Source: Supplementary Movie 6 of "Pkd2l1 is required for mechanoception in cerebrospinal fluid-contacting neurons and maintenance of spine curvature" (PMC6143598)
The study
The authors examine how cerebrospinal fluid flows in the central canal of the embryonic zebrafish spinal cord, and whether the neurons that contact this fluid (CSF-cNs) sense it. They compare wild-type embryos with mutants affecting cilia motility (cfap298) or the channel Pkd2l1, which CSF-cNs express.

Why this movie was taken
It is the pkd2l1 mutant member of a set of calcium recordings that also includes wild-type and cfap298 mutant embryos. The embryo is a pkd2l1-/- null mutant, 24-26 h post-fertilization, carrying Tg(pkd2l1:GCaMP5G), so CSF-cNs express a calcium sensor (brighter when calcium rises). It was paralysed with α-bungarotoxin, embedded in agarose and not deliberately stimulated. Single greyscale panel, spinning disk confocal, acquired at 4 Hz and sped up 5x; no clock is printed and the exact duration is not given. Many file frames are repeats. Scale bar 20 µm. The orientation of the view is not stated.

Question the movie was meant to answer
What does calcium in CSF-cNs do over time in an embryo without functional Pkd2l1?

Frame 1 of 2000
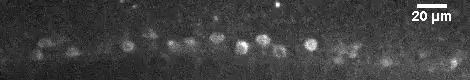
These are cerebrospinal fluid-contacting neurons (CSF-cNs), which line the central canal of the embryonic spinal cord. From other work, they are GABAergic cells that send a short apical process, bearing a cilium and microvilli, into the fluid, which motile cilia keep moving. Pkd2l1 is a calcium-permeable cation channel, and in these small, high-resistance neurons even brief openings can depolarise the cell and bring in calcium. This embryo lacks functional Pkd2l1, and paralysis removes muscle contraction, so the recording asks how much spontaneous calcium activity remains when the channel is gone.

The mutant neurons are present and express the pkd2l1-driven sensor: about twenty rounded somata, roughly 8 µm across, form two loosely staggered rows along the cord. The row bordering the darker tissue, which is probably the notochord, would be the ventral CSF-cNs, and the other row the dorsal ones. Losing the channel has therefore not prevented these cells from forming or switching on the promoter. A few somata are much brighter than their neighbours, but one frame cannot separate raised calcium from differences in GCaMP5G expression or focal depth. One bright soma has a brighter zone along one side, probably sensor-rich cytoplasm beside a dimmer nucleus, since GCaMP is largely kept out of nuclei. This is the baseline; only changes within individual cells will reveal calcium activity.

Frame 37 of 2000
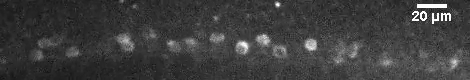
One neuron has just raised its calcium, so losing Pkd2l1 does not silence these cells completely. A soma that was almost indistinguishable from background, touching a steadily visible neighbour, lights up abruptly about halfway through the interval and is still bright at the end. The adjoining cell barely changes and the rest of the row keeps its resting brightness. A focus shift or movement is therefore unlikely, and the event appears confined to one cell rather than spreading along the cord.

The fast rise and sustained glow fit a brief calcium entry followed by slower clearance and slow GCaMP decay, although repeated file frames prevent reliable timing. Since functional Pkd2l1 is absent, the calcium must come by another route: probably voltage-gated calcium channels opened by synaptic or electrical input, or release from internal stores. The movie cannot tell these apart. The steady brightness of the other somata suggests that their differences at the start reflect mostly sensor level or depth.

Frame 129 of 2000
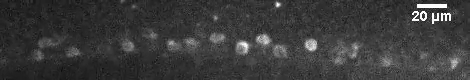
The active neuron is now clearing its calcium and returning to rest, which completes a single transient. Its soma stays bright through roughly the first third of the interval, then dims progressively until it is again barely distinguishable from background, as it was before the event. The touching neighbour keeps its own brightness throughout, so the loss of signal is unlikely to be drift out of focus or bleaching.

The lingering bright phase suggests that calcium entry or release outlasted the abrupt onset, perhaps through repeated firing or a prolonged depolarisation, rather than one very brief opening followed by immediate decay. Pumps and exchangers in the plasma membrane and endoplasmic reticulum probably then removed the calcium, with GCaMP5G unbinding adding some lag. Recovery to baseline argues against a dying cell with uncontrolled calcium.

No other soma shows a clear transient, so the row remains largely quiet without Pkd2l1, and this event triggered no visible response in its neighbours.

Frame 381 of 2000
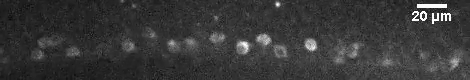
The CSF-cNs stay at rest through this longer interval: no soma shows a calcium rise that stands out from the flicker, and the neuron that fired earlier does not visibly fire again. An event as prolonged as that first transient should have been noticeable, although a brief or weak one could be missed. The same few somata remain the brightest throughout, which supports differences in sensor level or depth rather than ongoing calcium activity. One cell keeps a bright rim around a dim centre, as expected for resting GCaMP in a thin shell of cytoplasm around the nucleus.

The quiet fits the loss of a major source of spontaneous depolarisation. Without Pkd2l1 openings, these neurons probably seldom reach the threshold for voltage-gated calcium entry, so the earlier transient looks like an occasional event by another route. This movie alone cannot prove that link, because wild-type CSF-cNs may also pause; the comparison with wild-type recordings must show whether this silence is abnormal.

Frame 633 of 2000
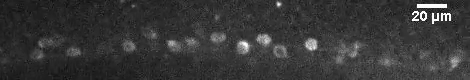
Two CSF-cNs now show low-level calcium activity, while the rest of the population stays at rest. A moderately bright soma in the row next to the dark tissue, probably the ventral row, steps up by about a fifth near the start of the interval. It then stays about a tenth above its earlier level, with small, brief peaks continuing to the end. Farther along the same row, the bright soma with a brighter side climbs more gently, by less than a tenth on average, with a small peak near the middle. Their closest neighbours do not follow them, so a change in illumination or focus is an unlikely cause.

These rises are far smaller than the early transient, and each has several peaks instead of one large rise and fall. They probably reflect brief, repeated depolarisations that let in a little calcium through voltage-gated channels, or small releases from stores. Pkd2l1 cannot be the route here. The neuron that fired early has not fired again, so its transient still looks isolated. Another bright soma dims slowly by a few percent with no onset or decay, which is better explained by a small focus change than by falling calcium.

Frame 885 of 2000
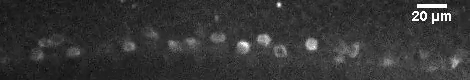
The small bout of calcium activity now ends and the CSF-cNs return to quiet. The moderately bright neuron that was fluctuating gives one last brief peak early in the interval, about a quarter above the level it then settles to. It falls back over the next stretch and ends slightly below where it stood before the bout. The bright soma with the brighter side shows one brief rise of about a tenth soon afterwards and then declines gradually. The two peaks are close in time but not simultaneous, and the cells lying between them do not respond, so nothing here shows activity passing from one to the other.

Peaks followed by a return to rest mean that these neurons still admit calcium and clear it without Pkd2l1, though in small amounts. The likely routes remain voltage-gated channels opened by occasional depolarisation, or internal stores. The dim-centred cell keeps its clear cytoplasmic rim and steady signal, so at least this neuron is silent without a visible sign of damage. The neuron that fired early has not fired again. A dorsal soma fades slowly by roughly a tenth with no abrupt step, more likely a focus change than a calcium signal.

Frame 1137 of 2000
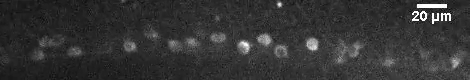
One CSF-cN begins a slow calcium rise while most of the row stays at rest. It is the neuron touching the cell that fired early in the recording. Its soma brightens in a brief small peak near the start of the interval, settles, and then climbs gradually until it is a little over a tenth above its resting level at the end. The cell it touches stays silent, so the rise is not light spilling over from a second transient there. A gradual climb with a small peak on top suggests weak, repeated depolarisation whose calcium is not fully cleared between events, although a slow release from stores would look similar.

One of the brightest somata shifts in fine grain from moment to moment while its overall signal stays level. A steady signal fits a high sensor content or good focus better than ongoing firing. This soma looks almost evenly filled, unlike the nearby cell with a clear rim, perhaps because the focal plane misses the centre of its nucleus or because some sensor has entered it. The earlier bout in the moderately bright neuron has ended and that cell is quiet. Activity without Pkd2l1 is therefore weak and limited to single cells, but it has not stopped.

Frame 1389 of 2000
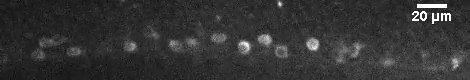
One CSF-cN now fires repeatedly, the strongest calcium activity since the early transient. The neuron touching the cell that fired first makes a small rise, drops back close to rest, and then goes through a series of peaks. The largest is about two-thirds above its resting brightness. Between peaks the signal falls only part of the way back, and by the end of the interval it is close to rest again. The whole soma brightens, most strongly along the side that was already bright, where sensor-rich cytoplasm probably lies beside an off-centre nucleus. The touching cell stays dark, so the two neighbours are active independently.

A second neuron, the bright soma with a bright cap farther along, has a separate brief rise of nearly a fifth while the first cell is between bouts. It returns to rest quickly. Both cells lie in the row next to the dark tissue, probably the ventral row. From other work, ventral CSF-cNs are the population with spontaneous calcium transients at this age (PMC7591253).

Partial decay between peaks suggests repeated bursts of depolarisation with calcium building up, probably through voltage-gated channels, since Pkd2l1 is absent. The mutant neurons are thus not silent, though only two are active here and not together.

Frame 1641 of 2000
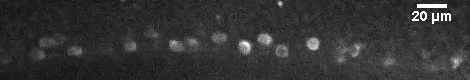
Calcium activity moves to other CSF-cNs. The bright soma with a bright cap begins a sustained rise about two-fifths of the way through the interval. It climbs in several peaks to about a third above rest and is still raised at the end. Its adjacent bright neighbour does not change, so a general focus or illumination shift cannot explain it. Late in the interval the moderately bright neuron that was active much earlier in the recording starts again, with peaks about 40 percent above rest. The cell that fired repeatedly in the previous interval gives only small residual peaks and returns to rest.

These neurons lie in the same row, probably the ventral one, but they start and stop at different times. That argues against a shared trigger such as a movement of the cord, and fits depolarisation arising separately in each cell. The brightening is strongest on the side that was already bright, as expected if most of the sensor lies in cytoplasm beside the nucleus; it need not mark a local entry site. Two dimmer somata in the row each show one small, brief rise close to the limit of detection.

The calcium must enter or be released by a route other than Pkd2l1, probably voltage-gated channels or stores. Most cells remain quiet throughout.

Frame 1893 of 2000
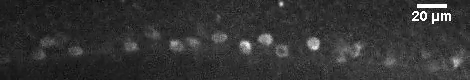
Two CSF-cNs are active in this interval and then recover. The moderately bright neuron peaks soon after the start, briefly reaching about 70 percent above rest, and falls back. After a quiet stretch it starts a second bout of peaks, about 40 percent above rest, which is still in progress as the interval closes. The bright soma with a bright cap has one more peak, about a quarter above rest, and then declines gradually to its baseline. That decline ends the rise that began in the previous interval and confirms it as a real calcium signal with an onset and a decay.

The early peaks in the two cells fall close together, but the second bout occurs in only one of them and the somata between them do not respond. A shared input at that moment is possible, yet independent activity explains the whole sequence more simply. The neuron that fired at the start of the recording stays silent.

Across nearly the whole recording, activity without Pkd2l1 consists of one large isolated transient and several bouts of smaller rises in a few cells, probably of the ventral row. The mutant neurons can still raise and clear calcium, but most seldom do. Whether cilia-driven fluid flow normally opens the channel cannot be judged here; that needs the wild-type and cfap298 recordings.

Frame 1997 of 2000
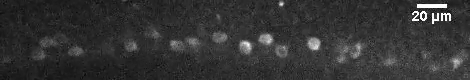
The CSF-cNs end the recording at rest. The moderately bright neuron is finishing its second bout: its calcium falls back to the resting level over roughly the first half of this short interval, while its dimmer neighbour shows no matching change. No new transient begins in any soma, and the neuron that fired early stays silent. The bright soma with a bright cap, active in the previous intervals, is steady at baseline.

The return to rest shows that these neurons still clear calcium after repeated rises. The view has a limit, though: in other work Pkd2l1 is concentrated in the apical process that contacts the fluid (mouse, PMC13623376; zebrafish embryo, PMC7591253), which is not resolved here, so small calcium signals confined to that process would go unseen. What the movie does support is that large calcium rises reaching the soma are rare in this mutant, while smaller ones recur in a few cells. This is probably because the cells lack the channel openings that would depolarise them, leaving only weaker or less frequent drive.

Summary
CSF-cNs line the central canal and extend an apical process into the cerebrospinal fluid. In other work, openings of the cation channel Pkd2l1 can depolarise these small, high-resistance cells. In this paralysed mutant, about twenty CSF-cNs formed two loosely staggered rows, probably ventral and dorsal, and expressed GCaMP5G, so the cells had formed and their promoter was active without the functional channel.

Between frames 1 and 37, one dim soma of the probable dorsal row abruptly raised its calcium, to several times its resting brightness. It stayed high into roughly the first third of the interval to frame 129, then returned to baseline by the end and did not fire again. A touching neighbour did not respond. Three somata of the probable ventral row later showed smaller, repeated rises. One moderately bright cell had a weak bout at about frames 385–680 and stronger ones at about 1590–1690 and 1830–1930, with peaks up to 70 percent above rest. The neighbour of the first active cell fired repeatedly at about frames 1250–1380, with peaks up to about two-thirds above rest. A bright cell had a brief rise near frame 1237 and a longer one, up to about a third, at about frames 1490–1780. Each recovered. The bouts were mostly staggered, and the other somata showed at most small changes. Repeated file frames prevent reliable conversion to seconds.

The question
Without functional Pkd2l1, somatic calcium in CSF-cNs is mostly flat, but not completely so: one large transient and several bouts of smaller rises occur in four cells. The companion wild-type recording (Supplementary Movie 4) is far more active. Twelve of nineteen measured somata more than double their brightness, most of them in the corresponding row and many repeatedly, against one of twenty-two here. That difference supports a major role for Pkd2l1, as does later work describing embryonic CSF-cN activity as abolished in this mutant (PMC7591253); this embryo shows that some residual activity can remain. These are single embryos with different display contrast, so the size of the reduction is approximate, and brief or apical-process signals could be missed. The cfap298 recording (Supplementary Movie 5) is also quiet, with one clear small event among nineteen somata, which fits a contribution from cilia motility, but no recording here shows directly that flow opens the channel.

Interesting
First, the residual rises came mainly from the row that is probably ventral, the population most active in wild-type embryos (PMC7591253). They were small, repeated and mostly out of step. They may reveal a weak calcium route independent of Pkd2l1, such as voltage-gated channels driven by synaptic input, or store release. I am confident of the rises but unsure of their source. Patch recording with calcium imaging, plus blockers of voltage-gated channels, synaptic receptors or store release, would separate these.

Second, the single large transient arose in the other row. A cell in the corresponding row of the wild-type recording also fires one isolated large transient. Sparse transients of probable dorsal cells may therefore depend little on Pkd2l1. Confidence is low, with one event in each embryo. Counting such events in many mutants and siblings, with markers separating dorsal from ventral cells, would test this.

Third, resting brightness differs widely between cells, and some somata show a clear rim while others have a bright cap or look nearly filled. Resting level could reflect promoter activity, maturity, subtype or depth, and the caps may mark cytoplasm beside an off-centre nucleus. I am moderately confident that calcium activity is not the main cause, since these differences persist between bouts. A calcium-insensitive reporter with nuclear and apical markers in three-dimensional stacks would show this.

